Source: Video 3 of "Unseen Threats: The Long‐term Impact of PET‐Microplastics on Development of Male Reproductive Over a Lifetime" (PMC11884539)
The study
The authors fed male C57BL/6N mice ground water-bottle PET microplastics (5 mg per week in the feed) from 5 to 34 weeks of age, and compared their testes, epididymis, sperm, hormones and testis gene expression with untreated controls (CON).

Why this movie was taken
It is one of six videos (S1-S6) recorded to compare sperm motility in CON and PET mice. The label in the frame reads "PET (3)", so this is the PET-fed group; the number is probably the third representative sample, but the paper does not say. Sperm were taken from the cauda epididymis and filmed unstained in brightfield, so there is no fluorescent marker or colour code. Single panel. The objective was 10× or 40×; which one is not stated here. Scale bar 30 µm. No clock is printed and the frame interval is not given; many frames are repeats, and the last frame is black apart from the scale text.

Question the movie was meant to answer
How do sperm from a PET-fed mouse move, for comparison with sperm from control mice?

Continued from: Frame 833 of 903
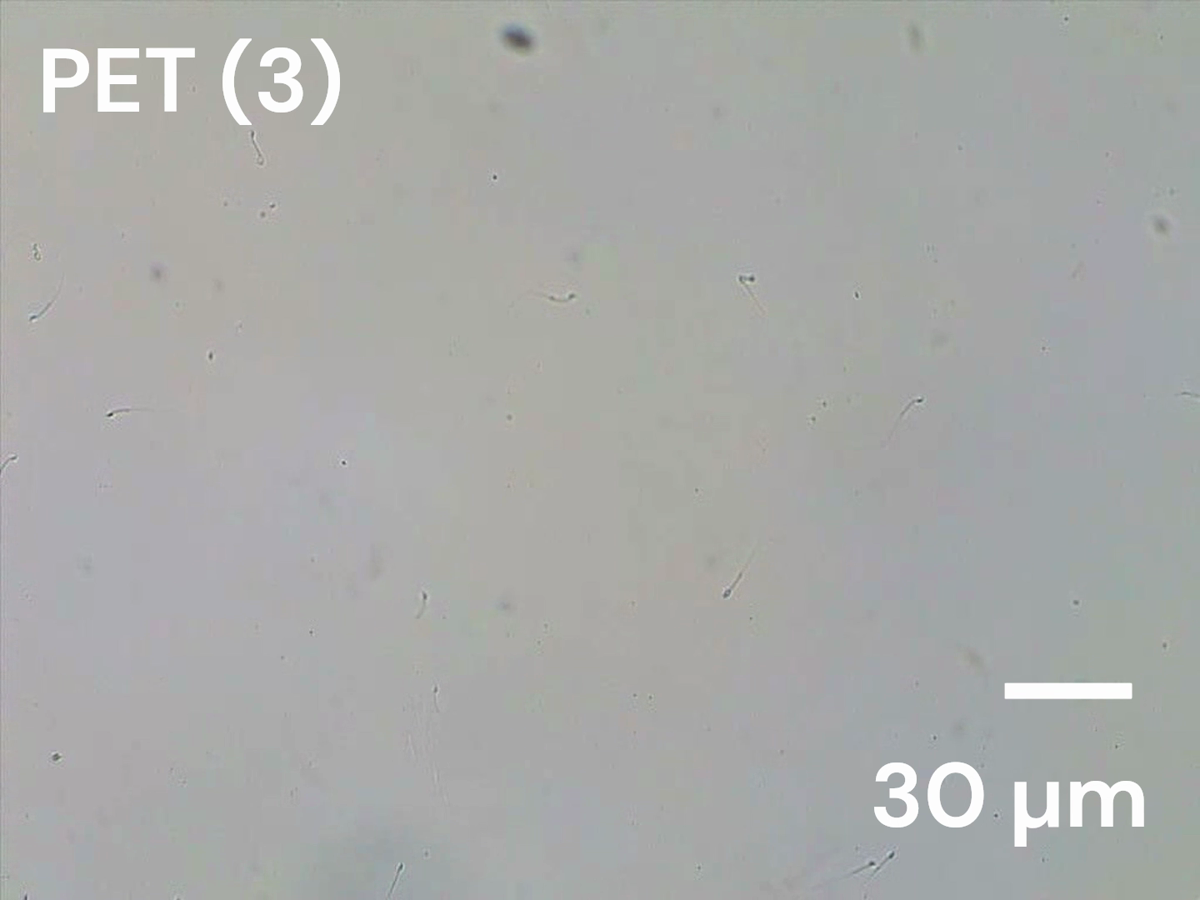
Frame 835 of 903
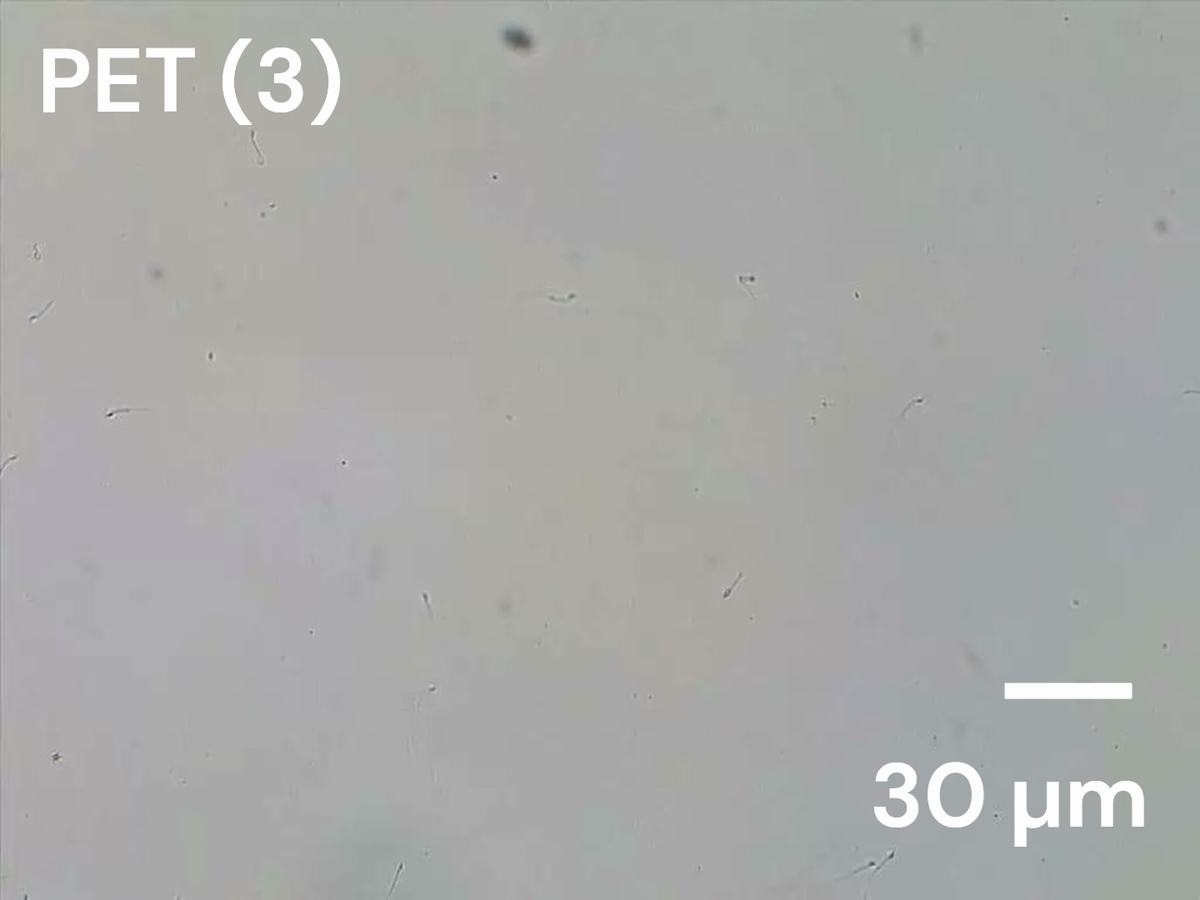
The tethered sperm's axoneme is probably still beating. Its flagellum slanted toward the lower left of the fixed head and now slants toward the lower right. Tails fade together across the field in this frame, but fading would shorten an outline rather than turn it, so bending or pivoting at the attachment is the better explanation. Its swing is now centred closer to straight down than it was at the start, so the cell may be turning slowly about its attachment.

The small cell just below goes from hanging down to a short hook beside the head, which fits continued beating, though its faded tail makes this weak evidence.

The arched sperm at the right, the central straight cell and the arched creeper keep their heads in place, and their shorter tails reflect the same lost detail. No progressive swimmer appears.

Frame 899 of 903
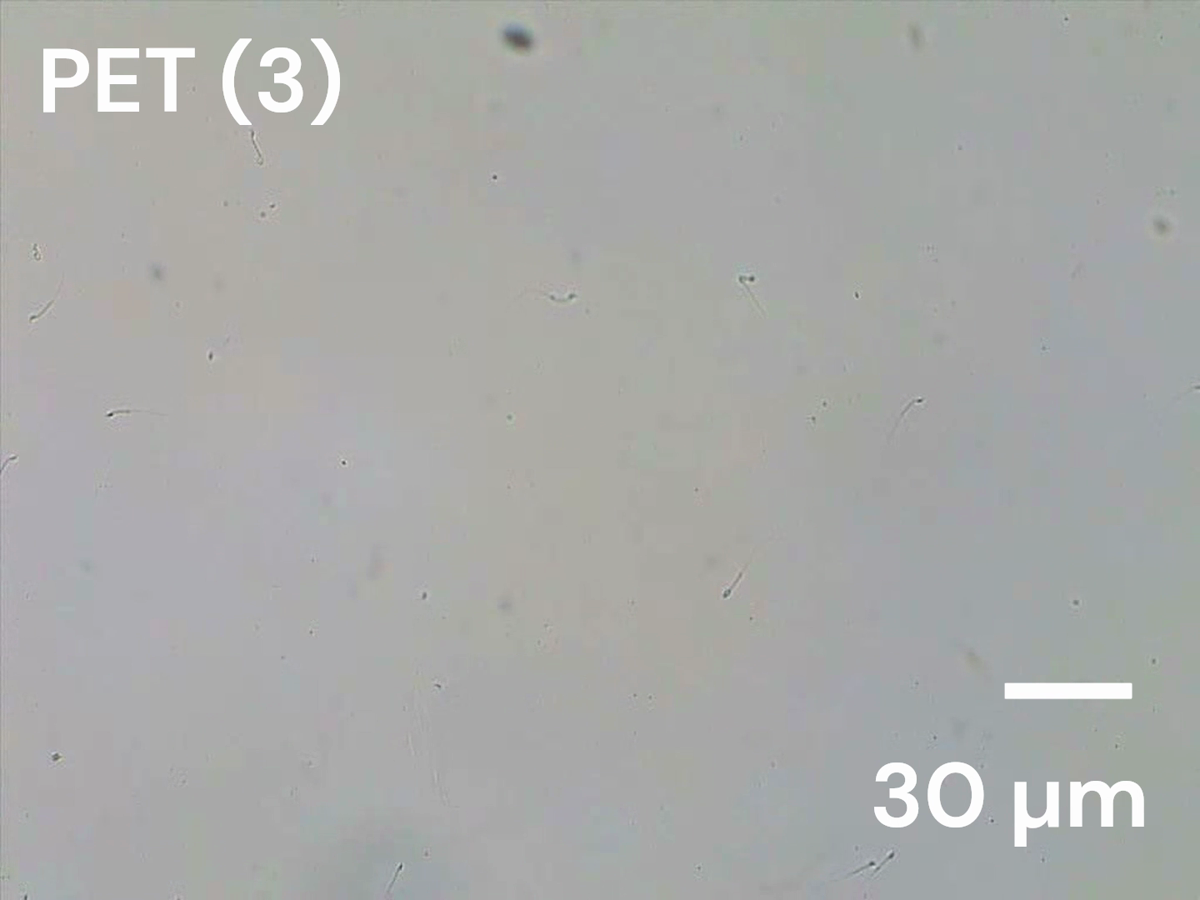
The tethered sperm is still beating at its attachment, but it makes no headway. Its flagellum alternates between slanting to the lower right, hanging down and hooking to the lower left, and in the last frame tips out of focus until little but the head shows. The swing is now centred near straight down, with a different tilt from its early position, so either the beat bias or the grip on the glass has shifted slowly.

The small cell below carries its tail from straight down round to the right, close to finishing its third turn since the movie began. The right-edge sperm goes back from flat to its slanted, arched pose. The stuck bottom-edge sperm now points its tail toward the lower left, nearly along the drift, and has stayed rigid throughout. The arched sperm and central straight cell hold their positions.

Across this sample, two sperm progressed clearly, three were active in place, and most stayed still. Working axonemes therefore exist, but adhesion, quiescence and death cannot be separated in the rest, and a PET effect needs the control movies.

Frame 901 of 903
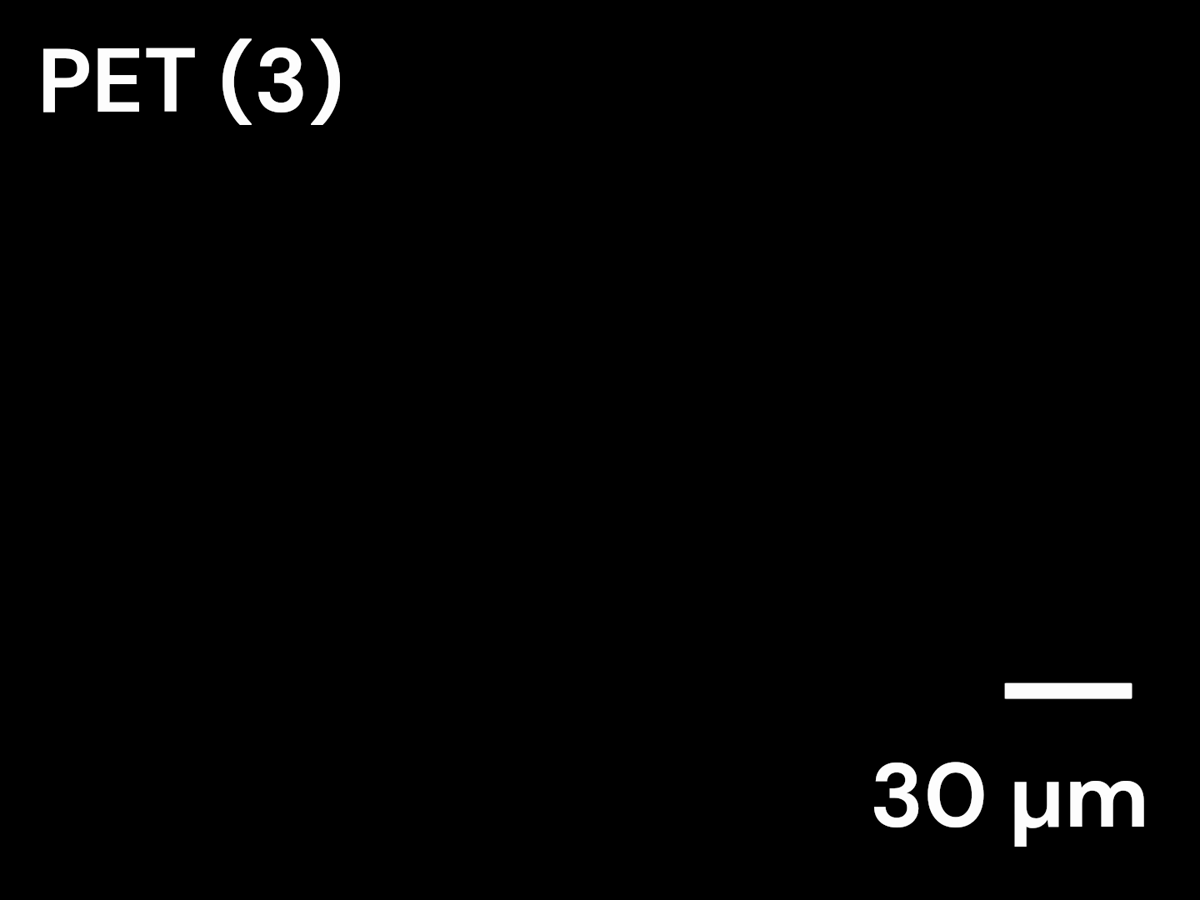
The sperm can no longer be followed: the recording has ended and the field is black apart from its label and scale bar, so this says nothing about whether any flagellum stopped. The last usable view still had the tethered sperm and the spinning small cell below it at their attachment points, with the arched and straight cells at rest.

The evidence therefore stays as it was. Two sperm turned their flagellar beat into sustained travel and left the field, three bent or spun in place, and most neither swam nor visibly beat. At least some cells from this PET-fed mouse thus finished with a working axoneme and usable ATP. Whether the still majority reflects poor energy supply, faulty epididymal maturation, death or simple sticking to the glass would need viability staining, a known frame interval and the matched control movies.

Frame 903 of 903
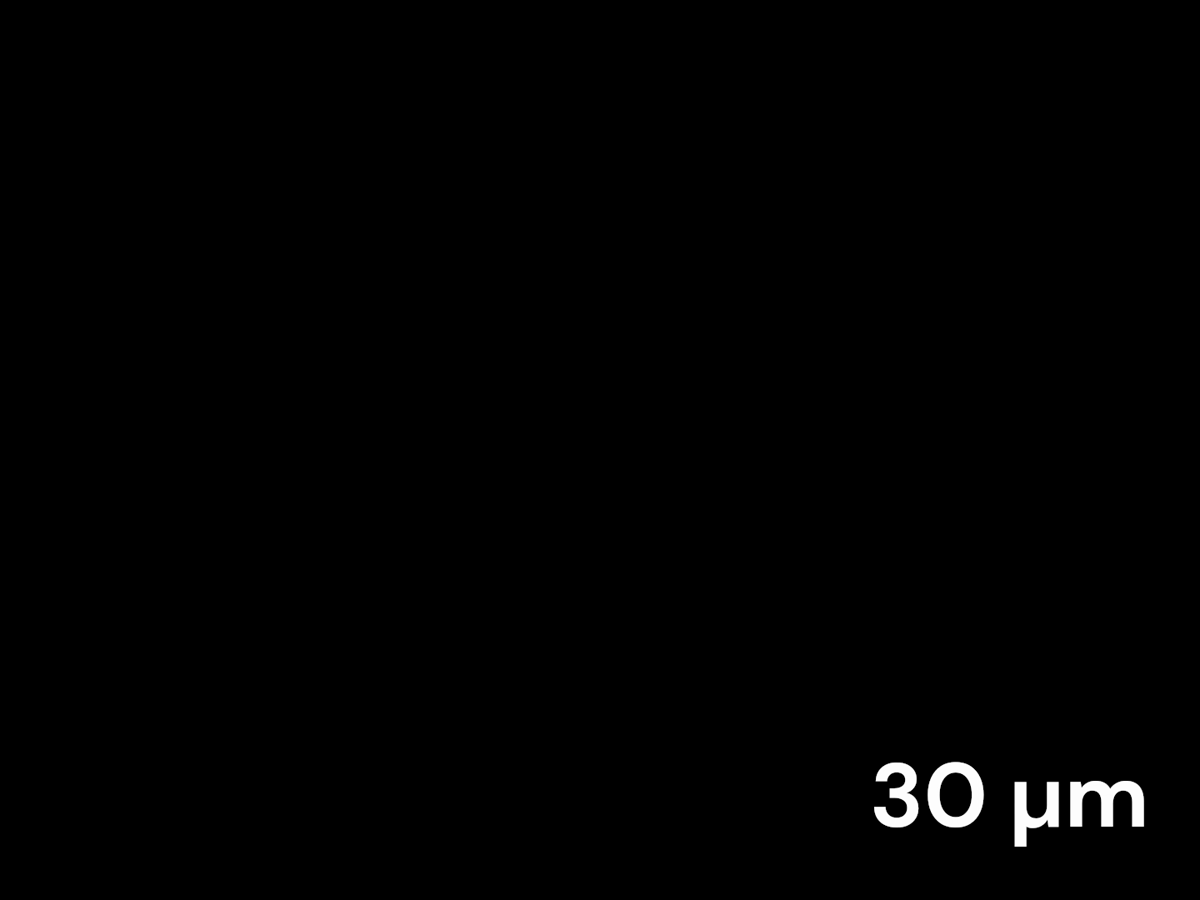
No sperm are in view over this interval, so the system shows nothing new: the recording is over and only part of its lettering remains. This tells us nothing about whether the tethered cells went on beating or the still cells ever moved.

My reading of the sample therefore rests on the earlier frames. Two sperm clearly coupled their flagellar beat to forward travel, three were active in place, one of them spinning about its head, and most showed no clear beat of their own. The swimmers show that at least some cells from this PET-fed mouse had a working axoneme and enough ATP to drive it, but one small field cannot give the motile fraction for the animal, and the still cells remain unexplained.

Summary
Mouse sperm swim when axonemal dyneins use ATP to bend the flagellum, a capacity gained in the epididymis. In this PET-fed sample, motility was split from the start. One sperm travelled about nine visible cell lengths by frame 199 at an even pace, crossed a resting cell, pushing its head briefly aside, and left the field by about frame 247. A second swimmer entered from the bottom edge near frame 175 and left at the right by about 287. Three cells were active in place. One, stuck by its head, kept swinging its flagellum until the end, in the first third about once every 14 frames. A small cell below it spun counterclockwise about its head, nearly three turns by frame 899. A right-edge cell held an arch until about frame 271, then reversed its bend in separate episodes (283-295, 343-367, 679-695, 799-831). Loose cells drifted with sperm-free particles; the arched creeper and a bottom-edge sperm stuck near frame 160 and then only pivoted slowly, one way. Most others showed no beat. The field was black by frame 901. No clock gives real times.

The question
The movie answers this partly. In this field, two sperm swam progressively (frames 1-287), three were active in place, and most neither travelled nor clearly beat. At least some cells from a PET-fed mouse therefore had working axonemes and ATP. The control movie looks different: its field is far more crowded, and many sperm cross it along long paths, while over frames 1-280 the other two PET movies show no long swimming path. This fits lower motility after PET, but the three control movies are the same recording under three labels, so the movies offer one control field against three PET fields, with unequal sperm density. An independent mouse study with smaller PET particles also reports lower sperm quality (PMC11598153). Absolute speed and beat frequency stay out of reach: the frame interval is unknown and the scale bar looks several-fold too long for these cells, since the dark part, probably head plus midpiece, measures only 7-9 µm by the bar, where roughly 36 µm is expected for a mouse sperm of about 120 µm (PMC8159377). Stillness cannot separate death, quiescence and adhesion.

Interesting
1. The small cell spins one way (frames 33-899, about 300 frames per turn) while its tethered neighbour beats mostly to one side and shifts its swing by only about 50 degrees. Tethered mouse sperm are known to spin in a direction set by which face of the head lies down, and some do not spin (PMC4354980). The spin is certain, its cause likely; a firmer grip on the neighbour is a guess. High-speed imaging of head orientation, with calcium indicators, would test it.

2. The U-shaped sperm above centre and the one with a doubled-looking head or neck keep their bends from frame 1 to 899, and a bottom-edge sperm keeps a sharp bend while drifting out. These could be fixed midpiece or neck flexures, or retained cytoplasmic droplets, suggesting osmotic stress or faulty epididymal maturation. Posture is fairly certain, meaning is not. Higher magnification, demembranation and blinded scoring against controls would help.

3. The arched creeper and a bottom-edge sperm held their angles while drifting, and turned by about 55 and 110 degrees only after their heads stopped (frames 160-899). One ends nearly aligned with the drift. This looks like flow turning stuck, inactive cells; confidence is moderate. Viability dye, bicarbonate or cAMP stimulation, and tracer beads could test whether they can still beat.

